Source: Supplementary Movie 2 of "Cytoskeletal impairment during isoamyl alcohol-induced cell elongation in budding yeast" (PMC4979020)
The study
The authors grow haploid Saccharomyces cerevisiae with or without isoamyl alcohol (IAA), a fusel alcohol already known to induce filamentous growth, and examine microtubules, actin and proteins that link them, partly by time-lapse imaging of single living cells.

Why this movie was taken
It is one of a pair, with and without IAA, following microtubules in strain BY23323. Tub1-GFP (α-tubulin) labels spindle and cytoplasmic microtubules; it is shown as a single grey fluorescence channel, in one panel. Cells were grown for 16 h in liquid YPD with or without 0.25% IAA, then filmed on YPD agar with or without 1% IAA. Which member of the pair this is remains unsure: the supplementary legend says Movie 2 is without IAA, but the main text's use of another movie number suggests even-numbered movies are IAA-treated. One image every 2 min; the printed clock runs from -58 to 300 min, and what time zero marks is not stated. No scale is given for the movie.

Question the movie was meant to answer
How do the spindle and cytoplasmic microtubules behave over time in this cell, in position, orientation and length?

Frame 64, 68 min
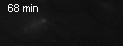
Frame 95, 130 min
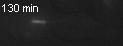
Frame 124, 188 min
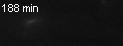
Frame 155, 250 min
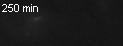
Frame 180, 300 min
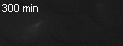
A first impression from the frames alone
The stretched spindle bends into an arc or hook within one or two frames, then compacts. Seen: the straight rod of 146-154 min is a curved arc at 156 min, with one bright end and a tapering other end, then a hook and a compact bundle. By eye, the arc's contour is only slightly shorter than the preceding rod. Inference: this looks more like a spindle bending with its microtubules still present than one shortened by depolymerization. Candidates are compression between two boundaries, loss of midzone crosslinking, or detachment of one pole so that the free end curls. Known: normal pre-anaphase spindles are stiff, and defective crosslinking allows bending.

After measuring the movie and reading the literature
A long yeast spindle bows once, then shortens
In one alcohol-treated yeast cell (1 event, 1 cell), a long straight division spindle becomes a sharply curved arc within one 2-minute frame, then shortens to a dot over about 12 minutes; why it bends was not tested.

What could not be tested comes first: there is one treated tubulin movie, one cell and one event, with no markers for poles, nuclear envelope or cell cycle, and one focal plane. The shape change is seen; its cause is not.

A long straight spindle becomes an arc. From 146 to 152 min the Tub1-GFP rod is 21-23 pixels long and straight to within a few degrees; at 154 min it appears as 18 pixels. At 156 min it turns through roughly 150 degrees, with a bright dot at one end and a tapering curve. At 158 min it is a hook, at 160 min a small bundle, by 168 min a dot. No frame among 140 measured has a larger bow, although solidity and a skeleton trace separate it less cleanly. The arc is 19.5-20 pixels long as a single curve, but only 15 in the best model, a dot plus curve. It keeps about 95% of the earlier signal. The first reader's view that bending precedes loss of microtubules is therefore supported, with that uncertainty in length.

Afterwards the object shortens and dims. Long bright rods were present in 17 of 53 frames from 50 to 154 min and in 0 of 73 from 156 min on. Three results weaken a final collapse: a blurred rod of 17-19 pixels returns at 184-186 min, the whole field dims near 168 min, and 2 of 8 compact views before the event were also dim. I favour failure or disassembly of the spindle with microtubules still attached to one pole, at about even odds. Buckling with partial recovery and a detached pole remain possible.

The source figure shows this cell as treated with isoamyl alcohol, so the supplementary legend has the pair reversed. Its panels stop at 76 min, and the text read discusses orientation and oscillation, not bending. The one untreated tubulin movie has only slight curvature in late anaphase and disassembly without an arc. Four other movies opened, none with an arc; only that one is a matched comparison.

The behaviour is of a known kind. Budding yeast without the crosslinker She1 have arched interpolar microtubules that buckle and collapse, some recovering, while wild-type metaphase spindles look rigid. What is left as new is a single similar event in a treated cell not known to lack a crosslinker. Reduced tubulin and disturbed Bim1, reported by the authors, make a weakened spindle conceivable, but nothing here tests it.

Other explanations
1. Buckling of an intact spindle that then tilts or shortens, with later partial recovery (about 20%). For: contour and signal largely kept at 156 min; blurred rod at 184-186 min. Against: it does not straighten at full length in the next frames; signal falls to about three quarters by 160-166 min, before most of the background dimming.
2. One pole detaches or the spindle breaks, leaving a dot or half-spindle beside a curved or tilted bundle (about 18%). For: a bright dot is needed in the fit; dot + straight rod beats a plain curve (585 v 656). Against: dot + curve is better (435), the curve begins at the dot, no lasting separate second body seen.
3. Straight spindle foreshortened in z plus a curved cytoplasmic microtubule (about 8%). For: single focal plane, spindle tumbles. Against: cytoplasmic microtubules are very faint in this movie and the arc carries most of the signal.
4. Motion in the exposure or compression (about 4%). Exposure is not stated and was not simulated. Against: V model fits worse; curvature persists in f109, f111-112; arc of about 15 x 7 px against 8 px blocks.

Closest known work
PMC5584168 (opened), nearest: she1-delta budding yeast with GFP-Tub1, metaphase arrest; 32.1% bent/collapsed; arched interpolar microtubules inside the nucleus; bent spindles buckle and collapse (11 of 26); 6 of 11 collapsed she1-delta spindles recover; wild-type spindles appeared rigid. Same: arc, then collapse. Differs: mutant and metaphase block against an IAA-treated cell and a longer rod. Left as new: a single instance in a treated cell not known to lack She1.
PMC8577847 (opened in part): times spindle breakdown in kar9-delta cells with misaligned spindles; shape not described in what I read.
PMC4957831 (opened in part): premature spindle breakage in endocytosis mutants through early ring constriction; no arc in passages read.
PMC9018073 (opened in part): fission yeast, collapse from loss of overlap without Ase1; not bending.
PMC4979020: source. No other isoamyl alcohol spindle paper appeared in the one search made for it.

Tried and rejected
Fit in a check gave no output; fit in a check fell into bad minima for straight frames and its arc values for those were discarded; a check, seeded from the straight solution, replaces it. Duplicated frames: none. Two-rod (V) shape: worse fit. Foreshortening as sole cause of the dimming: weakened, not excluded (6 of 8 earlier compact views stayed bright, 2 did not). 'Permanent' or 'irreversible' collapse: withdrawn, because of the blurred rod at 184-186 min. Strong bending as a normal feature of untreated anaphase: not in the one control. Skeleton trace: underestimates arc length. Bending in Bim1 movies: none by eye.

